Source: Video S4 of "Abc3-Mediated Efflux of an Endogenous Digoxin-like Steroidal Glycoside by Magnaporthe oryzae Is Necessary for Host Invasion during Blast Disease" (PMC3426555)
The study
The authors purify a small molecule, called ATS, from infection structures (appressoria) of a M. oryzae mutant lacking the transporter Abc3, and test what it does in the fungus, in yeasts and in host plants. Fission yeast (Schizosaccharomyces pombe) serves as a test cell.

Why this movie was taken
It is one of a set comparing the actin cytoskeleton in S. pombe under different conditions. Here wild-type cells were treated with ATS; the methods give a 6 h treatment. F-actin is labelled with GFP, shown in grey (brighter means more labelled F-actin). The methods name two markers, GFP-CHD (calponin homology domain of Rng2) or Lifeact-GFP; which one is used here is not stated. Single panel, spinning disk confocal. Methods give z-stacks covering 4.5 µm in 0.5 µm steps, every 2 min over 2 h; the file has 48 frames, with no printed clock or scale bar. The frames are probably maximum projections, as in the related figure.

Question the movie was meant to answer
How is F-actin arranged in ATS-treated cells, and how does it change over time?

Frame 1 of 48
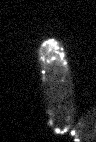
The subject is a rod-shaped fission yeast cell, which grows at its tips and divides across its middle. Its F-actin normally forms three structures: Arp2/3-nucleated cortical patches that drive endocytosis at growth sites, formin-built cables that carry myosin V cargo to the tips, and a contractile ring at division. In untreated cells, patches assemble and vanish within tens of seconds. They cluster at the old end after division, then at both ends later in G2, and move to the middle for septation. The experiment asks whether ATS, probably already present for hours, disturbs this arrangement or its turnover. At 2 min sampling, individual patch lifetimes cannot be followed, but persistent or misplaced actin can be.

The cell is now polarised but lopsided. F-actin packs into a dense cap at the free end, where patches merge into larger masses and some sit back from the tip. Only a few patches mark the opposite end, beside a neighbouring cell with its own bright spots there. The mid-cell has no ring, so this cell is probably in interphase, and there are no clear long cables, only a short streak along one side. Monopolar growth could explain the asymmetry; the clumped cap might be an ATS effect, but one frame cannot separate these.

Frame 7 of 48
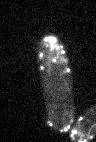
The free end is continually remodelling its F-actin, so this dense cap is not a frozen aggregate. Over about 12 min, thick filament bundles bend into closed loops, then curved strands, a deeper U-shaped basket and an arch, before the cell returns to a compact cap with scattered spots. No form keeps its shape from one 2 min sample to the next. This corrects my first reading: the larger masses are not just merged patches but probably include curled bundles.

In untreated cells, cables built by the formin For3 mostly run lengthwise. Solvent-treated cells in the companion movie also have some bent cables, but theirs are thinner and enter the cell body. Here the mid-cell stays almost bare and the bundles curl within one end, suggesting that assembly continues while cable extension or alignment fails. Cells lacking the myosin V Myo52 show curled, bundled cables in other work (PMC8015250); excess formin activity is another possible cause. Bundles could also be wrapping an unlabelled organelle. The opposite end keeps a few shifting patches, so the asymmetry persists without a ring. The neighbour also shows bent and branching-looking strands, so the disorder may not be unique to this cell.

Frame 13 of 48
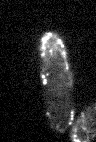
The free end takes its actin cap apart and rebuilds it within minutes, so the clumping is a recurring state of a live, turning-over network. The compact cap persists for one sample, breaks into separate patches by about 4 min, and is dense again 2 min later. A thick bundle then runs down one flank, joins a loop with a thin strand crossing the cell, and finally thins into a beaded strand reaching about a third of the cell length. This weakens my suggestion that cable alignment fails: bundles can run lengthwise, though none spans the cell. Formin-driven bundling probably alternates with severing or disassembly, but patches lined up along the cortex could also mimic a beaded cable.

The opposite tip loses most of its patches, leaving a short row on the flank facing the neighbour. A small patch cluster now sits on one side near mid-cell. Solvent-treated cells in the companion movie also carry patches along their flanks, so this is probably ordinary endocytosis away from the tips rather than a misplaced site. With no matching band across the cell, it is not evidence of ring assembly.

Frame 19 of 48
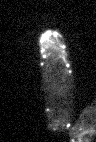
The cell keeps its actin assembly zone at the free end while replacing the structures inside it. A thick bundle and thinner strands first fan back from this tip, consistent with formin-built cables. They give way to compact masses, then to two curved strands lying crosswise just behind the cap. These are gone 2 min later and sit far from mid-cell, so they are not a contractile ring. The current cap is dense again, with a strand along one flank. The polarity cues that place actin nucleators probably persist even though cable orientation is unstable.

The mid-cell patch cluster was transient: single patches or pairs appear on one flank, then the other, briefly on both, then vanish. Patches turn over within about 25 s in other work (PMC2605553), so each sample probably shows new ones. This fits scattered flank endocytosis, which solvent-treated cells also show, better than a fixed misplaced site. Faint lines run along both flanks in one sample, so the cell can probably form thin long cables, though they do not last. The far end gains several patches, then drops to one or two, so it remains weakly active.

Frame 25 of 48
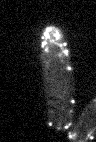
The free end again gathers its F-actin into a thick bundle and disperses it within one sample. At about 2 min, the bundle runs down one flank and bends across the cell, closing a basket behind the cap. Two minutes later only a patch-lined tip with fine curls behind it is left. A hooked strand follows, then a lengthwise strand along the opposite flank, a thicker bundle on that side, and now patch clusters around a darker centre with one thin strand crossing.

Cables in untreated fission yeast extend at roughly 0.3 µm/s, so each form could be built anew between samples. This argues against ATS simply freezing filaments; excess bundling or poor cable guidance is more likely. Baskets recur in this end, which fits bundles buckling near their nucleation site or wrapping an organelle.

The far end gains several patches, dims almost completely at about 8 min, then recovers. Its endocytic machinery is therefore still recruitable, but a sustained switch to bipolar growth is not shown. No ring forms.

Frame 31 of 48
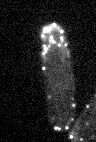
The free end goes through two more cycles of bundling and dispersal, so its actin disorder is dynamic and recurrent. F-actin first joins into a thick branched network, then a tapering bundle that leaves the cap along one flank and cuts obliquely across the cell. It breaks into patches and short strands, and the cap thins. Within the next 2 min a closed basket with a lengthwise tail appears, then gives way to patch clusters around the same region.

The tail suggests a formin-built cable looping back on itself near its origin. The enclosed space is no darker than the cytoplasm, which weakens the wrapped-organelle idea, though projected light could fill in a real void.

The far end nearly loses its patches when the oblique bundle is present, but keeps them alongside the basket, so competition for actin monomers does not explain both; focus may contribute. Its patches then persist for about 6 min, weaker than at the free end. Single patches still scatter along the flanks, and no ring forms.

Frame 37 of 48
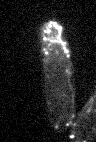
The cell now builds a cable running almost its full length while actin at the free end stays curled, so there is no general failure of cable extension. Behind the cap, patch clusters give way to a hooked bundle, a thick closed loop, a broad hook and then a crosswise band, each within 2 min. At about 10 min, a thin, continuous strand follows one flank from the free end nearly to the far end. It is now faint and broken, while a thick bundle runs down the same flank near the cap and sends a branch across the cell.

This confirms the long cables I had only inferred from faint flank lines. Faint stretches and patches already mark this flank in the samples before, so the cable probably follows a track that is used repeatedly, unlike the bundles at the tip. Cortical guidance therefore still works at times, and excess bundling near the tip nucleators becomes likelier than a lasting guidance defect. Which end nucleated the cable is not resolved.

The far end briefly lines up several patches, then weakens. The crosswise bands sit too close to the tip and change too fast to be a division ring.

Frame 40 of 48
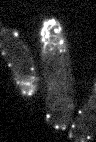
The cell keeps remaking its bundles at the free end, and F-actin now bends at the far end too. The cap is dense first, with a thick bundle down one flank. Two minutes later it is reduced to clumps, with a straight, thick bar slanting across the cell. It is now dense again, with curved bundles and fine loops behind it. The straight bar argues against buckling as the only cause of odd orientation; crosslinking between neighbouring bundles probably contributes.

The flank cable fades in mid-cell while a strand near the far end brightens and curves around that tip, then vanishes, leaving three patches. Part of this track therefore outlasts the tip bundles, which change in every sample. The far end may nucleate cables as well, or the cable may simply bend where it meets the tip.

A second neighbour, which must have drifted into view, has a crosswise bundle and patches near its tip. Tip-proximal crosswise actin is thus not unique to our cell. Solvent-treated cells in the companion movie also lay some cables crosswise, most clearly around ring assembly, so crosswise orientation alone cannot be assigned to ATS; thick bundles crowded into one end are the stronger difference.

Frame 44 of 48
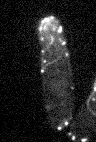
The free end again dismantles its thick bundles, and now its actin is mainly in cortical patches. The dense cap first opens into angular, intersecting bars. Next comes a compact mass with a straight bundle along one flank, then forked bundles slanting from the tip to that flank. By 8 min only a thinner cap, a short curl and one fine oblique strand remain. Sharp patches elsewhere argue against focus as the only cause. The forks and intersections fit crosslinking of neighbouring cables, as I suggested for the straight bar.

Patches now dot both flanks almost to mid-cell. Flank patches also appeared alongside the bundles, so they are not simply released when bundles fall apart. Solvent-treated cells carry a similar share of patches on their flanks, so this does not show a loss of endocytic confinement. The oblique strand lies nearer mid-cell than most earlier crosswise actin, but its thinness and slant suggest a stray cable rather than a ring.

The far end briefly lines up several patches, then keeps two. The second neighbour left view within 2 min, so its crosswise bundle cannot be followed.

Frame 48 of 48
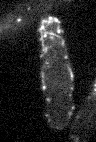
The cell rebuilds its dense cap within 2 min, so the patch-dominated state was only a pause. The cap then becomes a smooth thick crescent lining the tip and one flank, and next shifts to that side. Its continuous outline suggests bundled filaments along the cortex, although densely packed patches could blur together. Now the crescent is gone, replaced by discrete patches and thinner cables: one arches across behind the tip, others run along the flanks. The bright signal in the cap drops by roughly a third in this last step while flank signal rises, so released actin may feed these cables, though the signal is partly saturated and transfer itself is not seen.

At about 4 min, a long flank cable appears to join a thin strand crossing nearer the far end, so misoriented cables are not confined to the free end. The far tip holds several patches until about 6 min, then nearly empties while patches dot both flanks along most of the cell. Some of these dots may be cable fragments, and flank patches also occur in solvent-treated cells, so poor confinement of endocytosis is only a guess. The flank strands at mid-cell run lengthwise with no band between them, so they are not a ring. Solvent-treated cells in the companion movie built rings and divided, but they may have started at a later cell-cycle stage, so the missing ring cannot be assigned to ATS.

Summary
This fission yeast cell keeps one dominant F-actin assembly zone, at its free end, for the whole movie (0 to about 94 min). Arp2/3 patches, the sites of endocytosis, crowd there with thick bundles that are probably formin-built cables. The bundles repeatedly curl into loops, baskets and crosswise bars, then disperse, usually within 2 min (loops at 2–10 min, a lengthwise bundle near 24 min, patch clusters at 60 min, a dense cap with fine loops at 78 min). A thin cable runs nearly the full length at about 70 min, and parts of its flank track stay marked until about 76 min, so cable extension and guidance still work at times. The cap becomes a cortical crescent at 90–92 min, then gives way by 94 min to patches, an arched cable and flank strands. The far end gains and loses a few patches, and its patch signal falls by about half over the movie while the cap signal does not decline. The cell lengthens by roughly a fifth, almost entirely by steady advance of the free end, so growth probably stayed monopolar. No contractile ring or division appears.

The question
In this ATS-treated cell, F-actin is polarised to one end but disordered. The cap holds curled or crosswise bundles (frames 3, 17, 30, 39), long lengthwise cables are rare (around frame 36), and some patches lie along the flanks (frames 13, 48). Most structures turn over between samples, so this is not frozen actin. In the solvent-treated companion movie, patches cluster at both ends, thinner cables extend through the cell body, and cells assemble rings and divide. The thick bundles crowded into one end are therefore the clearest difference; bent cables and flank patches also occur with solvent. Movies of digoxin, excess calcium and *tef2*Δ cells also show dense caps with loops, so the pattern is not specific to ATS. The movie answers clearly how actin is arranged in this cell, but only partly how it changes, because 2 min sampling misses patch lifetimes and cable growth. The comparison supports an ATS effect without proving it: few cells are shown, their cell-cycle stages differ, and treatment began before imaging.

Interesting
1. The cell elongates without dividing. Its length rises from about 3.1 to 3.7 times its width with no ring, whereas solvent-treated cells begin ring assembly at about 3. ATS may delay division while growth continues. I am sure of the lengthening, much less of a delay, since one cell is followed and its stage is unknown. Test: time mitotic entry and septation in many treated cells, with spindle pole and ring markers.

2. The cap alternates between bundled and dispersed states. Cdc42 oscillates at fission yeast tips over about 4–6 min in other work (PMC7464287), so a similar rhythm could pulse formin activity. Here the cap signal shows no regular period and no clear opposition between the two ends, but 2 min sampling resolves such a rhythm poorly. Test: image every 5 s with For3 and Cdc42 reporters, and repeat in *for3*Δ.

3. Curled, bundled cables also appear in cells lacking the myosin V Myo52 (PMC8015250), so ATS might weaken the motor pulling that straightens cables. Nothing here reports myosin activity, so this is a guess. Excess formin activity or crosslinking would look similar. Test: follow Myo52-GFP movement along cables with and without ATS, and ask whether ATS adds anything in *myo52*Δ.

